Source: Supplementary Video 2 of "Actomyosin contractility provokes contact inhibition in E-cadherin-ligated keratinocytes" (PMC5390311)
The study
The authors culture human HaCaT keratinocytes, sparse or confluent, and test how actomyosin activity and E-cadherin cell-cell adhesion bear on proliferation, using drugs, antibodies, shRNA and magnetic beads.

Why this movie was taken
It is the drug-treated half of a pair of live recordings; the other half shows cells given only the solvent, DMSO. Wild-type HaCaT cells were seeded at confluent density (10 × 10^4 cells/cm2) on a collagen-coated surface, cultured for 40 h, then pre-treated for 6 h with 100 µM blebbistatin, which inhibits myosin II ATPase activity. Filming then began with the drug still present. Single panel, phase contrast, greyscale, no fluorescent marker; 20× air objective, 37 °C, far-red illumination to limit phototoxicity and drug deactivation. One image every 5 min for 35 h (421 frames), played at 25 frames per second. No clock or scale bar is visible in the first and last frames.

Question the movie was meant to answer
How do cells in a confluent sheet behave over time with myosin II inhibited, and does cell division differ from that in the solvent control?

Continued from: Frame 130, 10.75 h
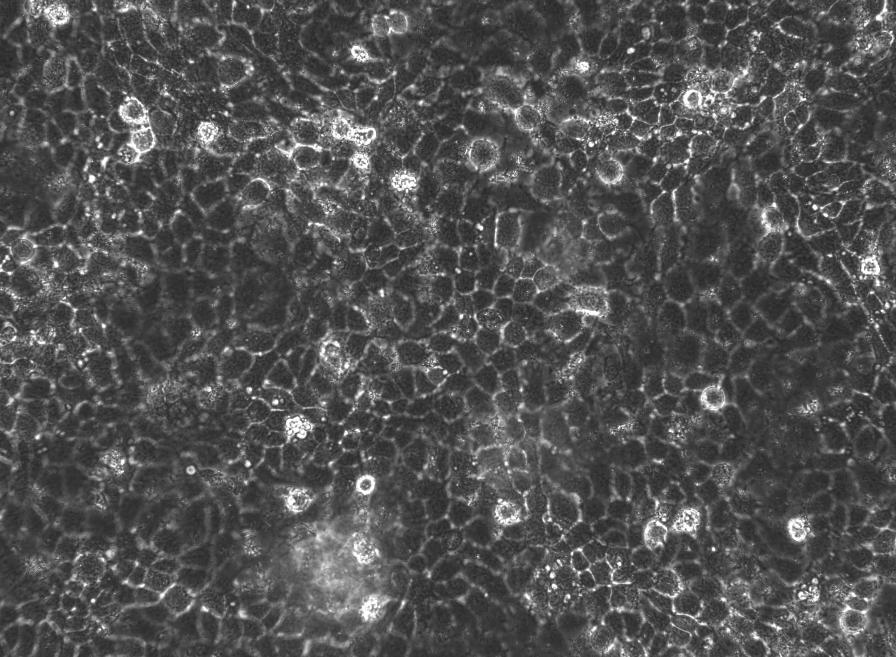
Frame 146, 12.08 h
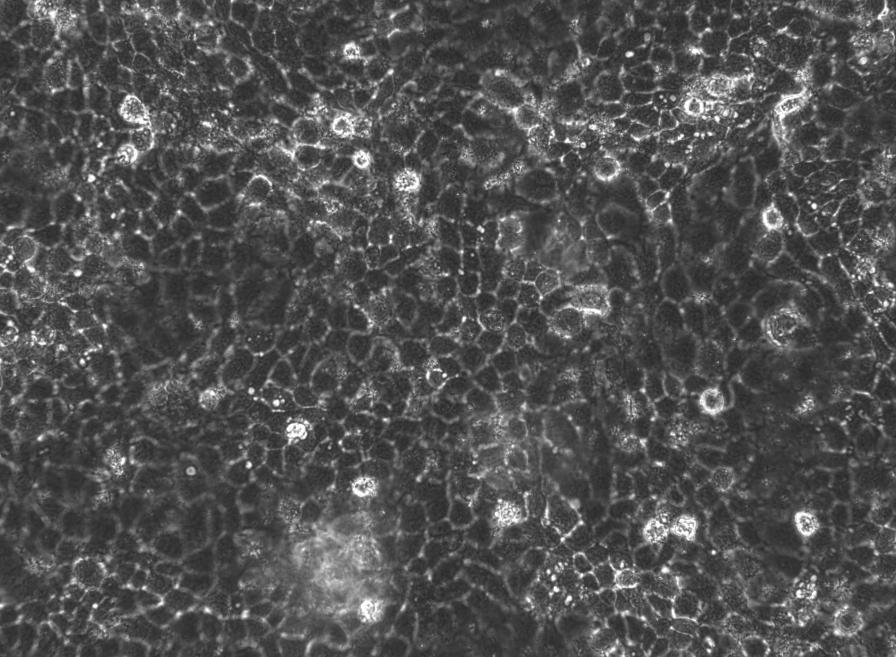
HaCaT cells still leave the rounded state mainly by respreading or dying, but a second cleavage attempt now appears. Below the top-centre sphere, a cell right of centre draws in from about 10.8 h, lengthens and is indented on both sides from 11.75 h; its waist narrows by about a quarter by 12.0 h, so this furrow is shallow. The top-edge cell keeps two lobes and a waist under half its original diameter until about 11.6 h, then the waist widens past half by 12.08 h as the lobes dull and spread, which suggests that its furrow is regressing rather than sealing. The large sphere near the top centre dulls from about 11.4 h and is flat by 11.67 h without a furrow, fitting mitotic exit with failed cytokinesis.

The sphere above the hazy patch that shrank by 10.58 h turns granular by 12.08 h, so shrinkage can precede this late stage of death by over an hour. Right of centre, one sphere stays smooth throughout.

The detached cell drifts rightward and pauses above the sheet from 11.42 h; whether it has reattached is unclear. At upper right, cells bunch into a wavy bright ridge by about 11.4 h, probably local buckling or lifting. No clear gap opens, so junctions seem to hold.

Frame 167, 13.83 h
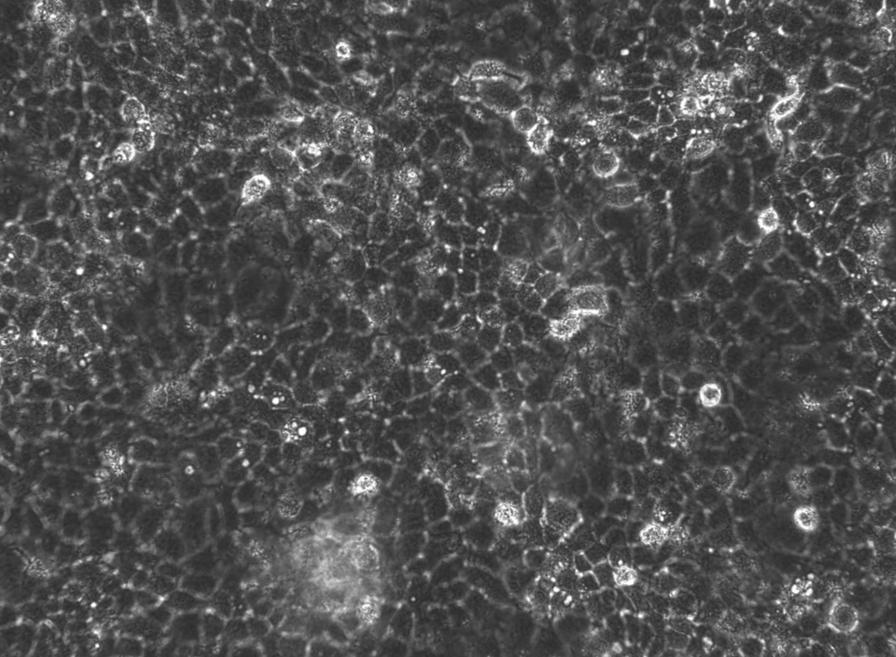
HaCaT cells now undo two cleavage attempts, while death and clearance outpace new rounding. The shallow waist of the cell right of centre smooths by about 12.4 h and the cell flattens by 13.0 h; the top-edge waist keeps widening, and by about 12.9 h I can make out no border between its lobes. Both probably end as single, perhaps binucleate, cells.

A refractile cell left of centre breaks into small bright beads by 12.67 h, as in apoptotic fragmentation. Others near the top centre fade by 13.50 h, and one of the lower-right granular pair fades by 13.83 h. The smooth sphere right of centre holds until 13.50 h, then tightens and brightens by 13.83 h. That repeats the shrinkage seen before earlier deaths, though its outcome is still open.

A cell left of the top-centre group draws in by about 12.67–13.00 h but becomes a textured teardrop rather than a smooth sphere, so it may be lifting or dying rather than entering mitosis.

The large detached cell drifts on and leaves view by 13.25 h, so it did not reattach here. Near the top centre, a bright-edged cell rises by 13.50 h, probably local buckling or overlap; no gap opens.

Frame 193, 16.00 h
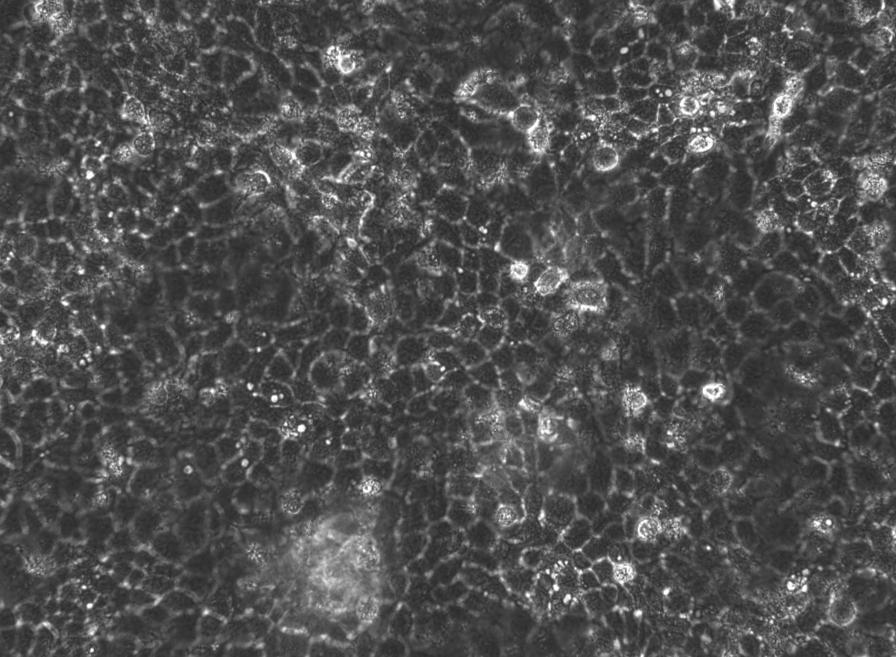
HaCaT cells continue to die and be cleared, with no convincing furrow and little sign of new mitotic-type rounding. The sphere right of centre settles its open outcome: it shrinks through 14.58 h, loses its circular outline by 14.92 h and is small and irregular at 16.00 h, so it is almost certainly dying rather than dividing. At lower right, a cell that had shrunk hours earlier loses its bright rim between 14.17 and 14.58 h, then breaks into bright beads by 16.00 h, as expected of apoptotic fragmentation; dying cells here can stay compact for hours before they break up.

Near the centre, a textured cell contracts into a compact, refractile body by about 14.92 h without first becoming a smooth sphere, which probably means death or extrusion. Such compaction need not mean myosin II has recovered, because dying cells also lose volume. Its neighbour gains a bright raised edge by 15.67 h, perhaps lifting as the local packing changes.

The textured teardrop left of centre loses its bright outline between 15.67 and 16.00 h without dividing. The surrounding sheet remains closed.

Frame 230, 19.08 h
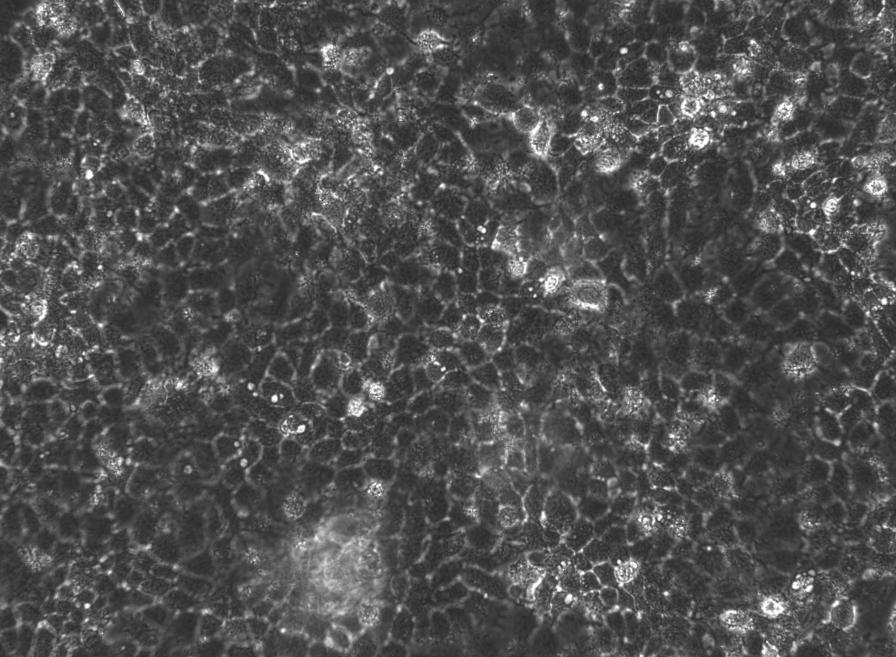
Death and clearance still dominate in this HaCaT sheet, and I see neither a convincing furrow nor a clear new mitotic sphere. The sphere right of centre, already small and irregular, turns granular and fades by about 18.6 h, which completes its death sequence. Near the centre, the compact body dulls by 17.0 h while its textured neighbour contracts and brightens, then becomes irregular and granular by 19.08 h. The smooth sphere near top centre also turns granular by about 17.5 h.

Left of centre, a knobbly cell rises by about 18.4 h next to a granular body already there at 16.00 h. They touch but arise separately, keep the same spacing and come from no smooth sphere, so they are two dying or lifting cells rather than daughters. A refractile doublet at upper left lasts only from about 17.5 to 18.1 h.

The sheet stays closed; neighbours probably spread beneath or around departing cells, which may need little myosin II contractility.

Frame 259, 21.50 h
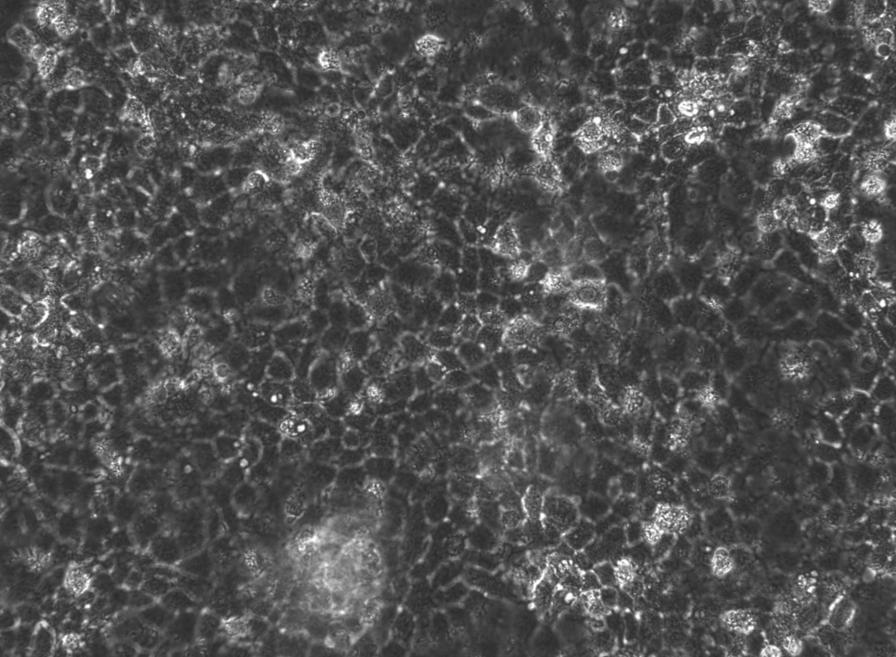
Death and clearance continue in this HaCaT sheet, and I see no convincing furrow or smooth mitotic sphere. The two textured bodies left of centre lose brightness from about 20.3 h and are duller and granular by 21.50 h, as expected of dying cells or fragments. The irregular cell near the centre also dims by about 20.3 h, while the broad cell beside it, whose bright raised edge has been there since filming began, persists, so a raised edge need not lead to loss.

Other cells rise or become refractile. At lower right, a compact, textured cell appears by 20.33 h and remains, and a granular patch nearby enlarges by 21.50 h. At upper right, a bright, notched mass builds from about 20.3 to 21.1 h. None passes through a smooth sphere, favouring death, extrusion or local overlap over mitosis.

At right, a granular cell develops radiating, fold-like lines from 19.50 h, perhaps wrinkling or branched protrusions as weakened contractility alters its cortex. The sheet stays closed.

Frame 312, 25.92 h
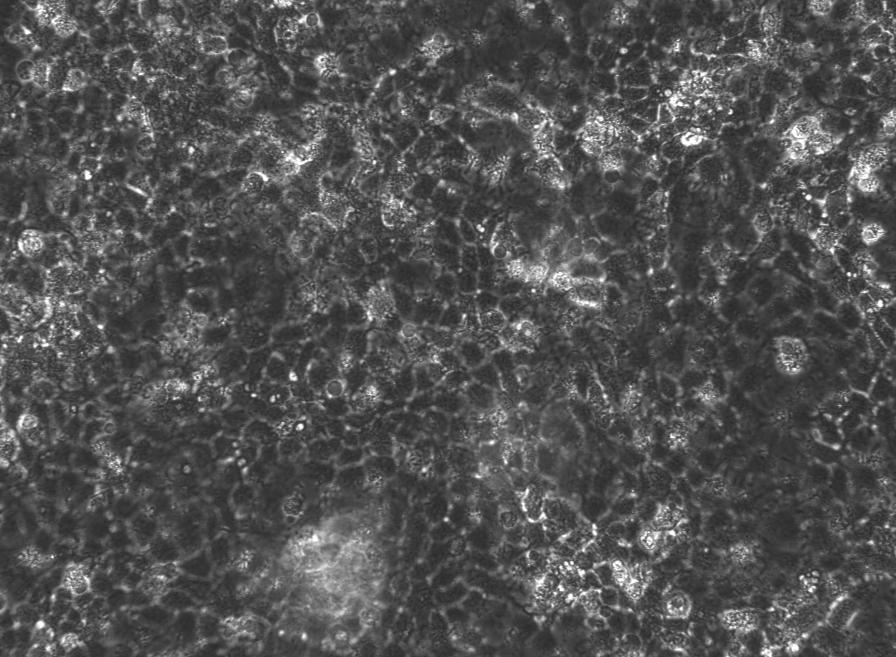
The HaCaT sheet is still losing cells, and I see no convincing furrow or smooth mitotic sphere. At right, the granular cell with radiating lines draws in slowly: its lines shorten by about 23.7 h, and by 25.92 h it is a compact, raised, textured body. Those lines now look more like folds or retraction fibres of a withdrawing cell than growing protrusions. Taking hours and keeping a coarse surface, it is probably dying or lifting out rather than entering mitosis; the mechanism could be cell shrinkage plus weakened adhesion, needing little myosin II.

The notched mass at upper right fills its notch by 22.25 h and is broad, granular and duller by 25.92 h, consistent with collapse or overlap. A small refractile body below it fades between 24.42 and 25.17 h, while a bright, granular cell rises at the right edge by 25.17 h. The lower-right compact cell shrinks and brightens by 23.00 h, then fades by 25.17 h, supporting death. No gap opens at any of these sites, so the remaining cells still maintain coverage.

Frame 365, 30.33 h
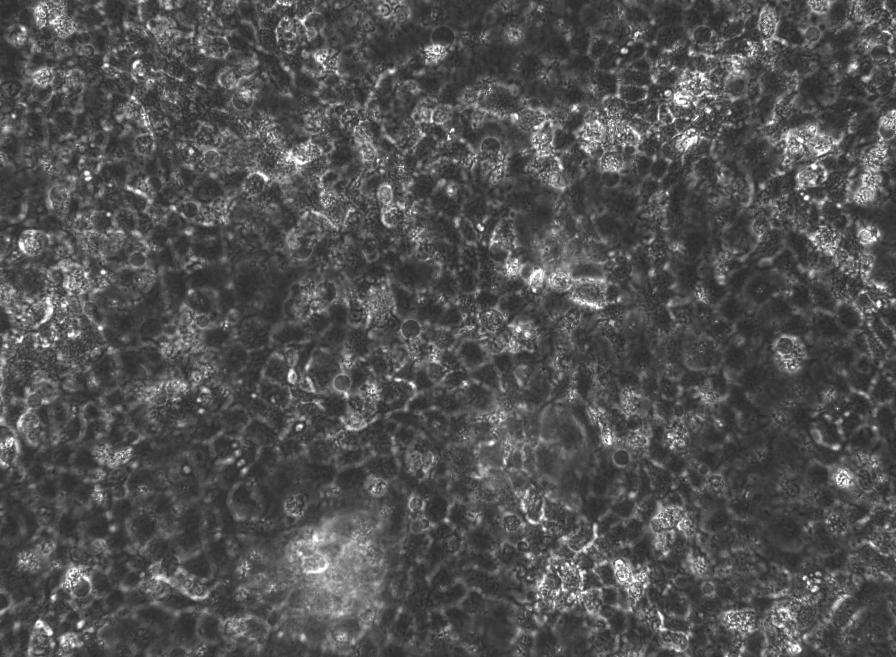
HaCaT cells keep lifting and dying, and some now seem to swell locally: smooth, thin-rimmed, clear spheres are more numerous than at 25.92 h. One forms right of centre by 29.58 h, beside a cell that had brightened by 28.17 h and then stretched into a ridge. Their empty interiors favour fluid-filled vacuoles or large membrane blisters over mitotic cells. Blisters usually need cortical pressure, so weak contractility makes vacuolation or swelling of injured cells the better guess.

The compact body that once had radiating lines supports vacuolation: a round, clear compartment becomes distinct inside its granular cytoplasm from about 27 h and roughly doubles in area by 30.33 h. The body's outer outline hardly changes, so it has neither divided nor been cleared, and its withdrawal need not mean imminent death.

At lower right, a cell is bright and granular by 26.67 h, then dulls and fades by 30.33 h, repeating the earlier death sequence; another brightens near the right edge by 30.33 h. I see no convincing furrow, and no gap opens in the sheet.

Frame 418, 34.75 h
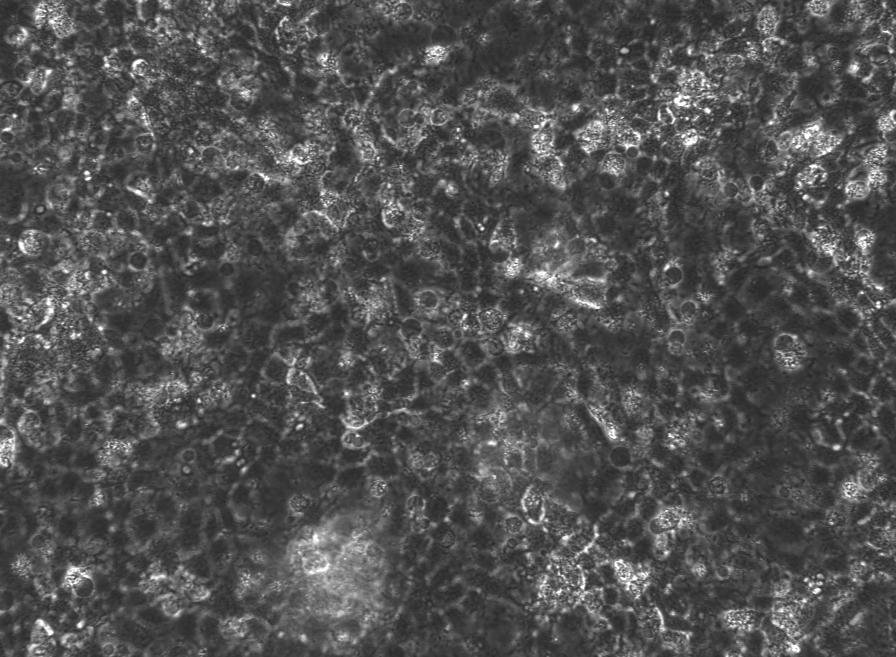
HaCaT cells now change mainly by local swelling, and I see no convincing furrow or smooth, bright mitotic sphere. Right of centre, one clear, thin-rimmed sphere appears by about 31.8 h and two more form beside it by 33.25 h; all persist at 34.75 h. The earlier sphere below them also lasts and enlarges slightly. Blebs in other cells usually retract within minutes, so slow growth and long survival favour fluid-filled vacuoles or stable blisters, probably from disturbed ion and water balance or membrane traffic. The clear compartment inside the compact body goes on growing, reaching about 1.7 times its 30.33 h area by 34.1 h, as a slowly filling vacuole would.

The sheet stays closed to the end. Over the recording, myosin II inhibition left rounding possible early, but furrows were rare and the three I could follow appeared to regress; respreading, then death, dominated. Failed cytokinesis fits best, but without nuclei polyploidy is not established, and this half alone cannot show that the deaths are drug-specific.

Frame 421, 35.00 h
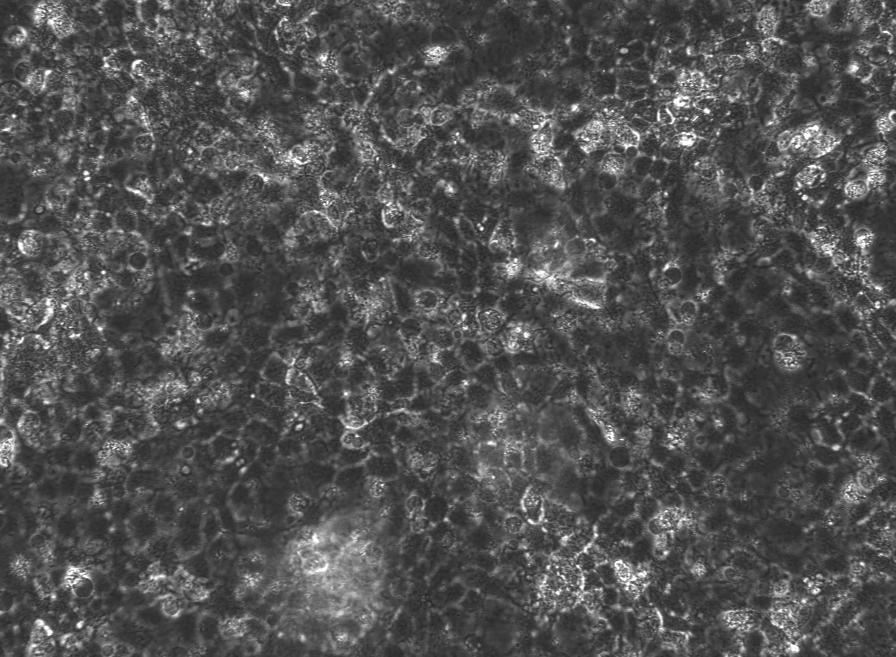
The HaCaT sheet does not visibly change over these last 15 minutes: no cell rounds up, furrows or divides, and no gap opens. The clear, thin-rimmed spheres right of centre keep their size and position, as does the clear compartment inside the compact granular cell beyond them. Blebs in other cells usually retract within minutes, so this stability still favours fluid-filled vacuoles or stable blisters, although so short an interval cannot show whether they are still slowly enlarging.

The bright, granular cells at upper right also hold their outlines, consistent with death and clearance proceeding over hours here. Small differences in border sharpness look like focus shifts rather than cell movement. The remaining cells keep the layer covered with myosin II inhibited, but coverage alone does not show that their junctions carry normal tension.

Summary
HaCaT keratinocytes form a joined sheet in which myosin II normally tensions junctions and drives the cleavage furrow. With blebbistatin present, many cells still rounded up within the sheet, and round cells roughly doubled in number by about 5 h. Residual cortical tension, swelling and loosened adhesion could account for this. Exit was abnormal. Many cells flattened without a visible furrow (from about 2.75 h), probably leaving mitosis without cytokinesis. Three furrows could be followed, and all appeared to regress: a far-right cell cleaved at 4.67–5.25 h and merged by 6.17 h; a top-edge cell became two-lobed at 10.58 h, but its waist reopened from about 11.7 h; a cell right of centre formed a shallow waist at 11.75–12.1 h that smoothed by about 12.4 h. Other cells stayed round for hours, shrank and turned granular, especially from 6.7 to 10.75 h, which fits death. From about 14 h, new smooth spheres were scarce, and death and clearance dominated. By 35.00 h the layer was coarsely granular, with persistent clear spheres, yet no clear gap had opened. Junctions and spreading neighbours probably kept it covered.

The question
The movie answers this partly. With myosin II inhibited, the confluent sheet stays closed; cells round early, then mostly respread or die, and mitotic-type rounding largely ceases later. I could confirm no completed division. The clearest evidence is the accumulation of round cells (0.00 to 5 h), the three furrows that regress and the granular cells at 9.67 and 19.08 h. This fits failed cytokinesis, but nuclei are unresolved, and more round cells could mean slower exit rather than more entry.

The DMSO half sharpens this. There, too, round cells rise by about 5 h and become far fewer by 18 h, and bright, granular bodies are at least as numerous at the end. So neither the late loss of rounding nor the granular bodies can be blamed on the drug alone. Round cells that resolve into two round outlines seem much commoner there, although crowding and movement make those counts uncertain. The difference is therefore most likely in how mitosis ends.

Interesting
Long-rounded cells split between respreading and death. Mitotic delay may commit some cells to apoptosis while others slip out as binucleate cells; a companion close-up of another treated cell shows a furrow regress by about 5 h and death some five hours later, so respreading may only postpone it. I am moderately sure of the two fates, but not of the cause. Labelling histones and caspase-3 activity would relate time in mitosis to fate; a mitotic-entry blocker and inactive (+)-blebbistatin would help separate mitotic damage from toxicity.

Clear, thin-rimmed spheres appear late and persist (31.8–35.00 h), and a clear compartment inside one compact cell grows about fourfold between 27 and 34 h. They could be vacuoles or stable blisters, from disturbed membrane traffic or water balance in injured cells. I am confident they last, but unsure what they are. Membrane and lysosome dyes, fluid-phase dextran and confocal imaging would distinguish these.

The sheet stays closed despite many losses. Neighbours may cover vacancies by crawling rather than by contracting an actomyosin ring, although hidden lower cells could also maintain coverage. I am fairly sure there is closure, but not of its mechanism. Confocal imaging of actin and E-cadherin, with Rac or Arp2/3 inhibition, would test this.

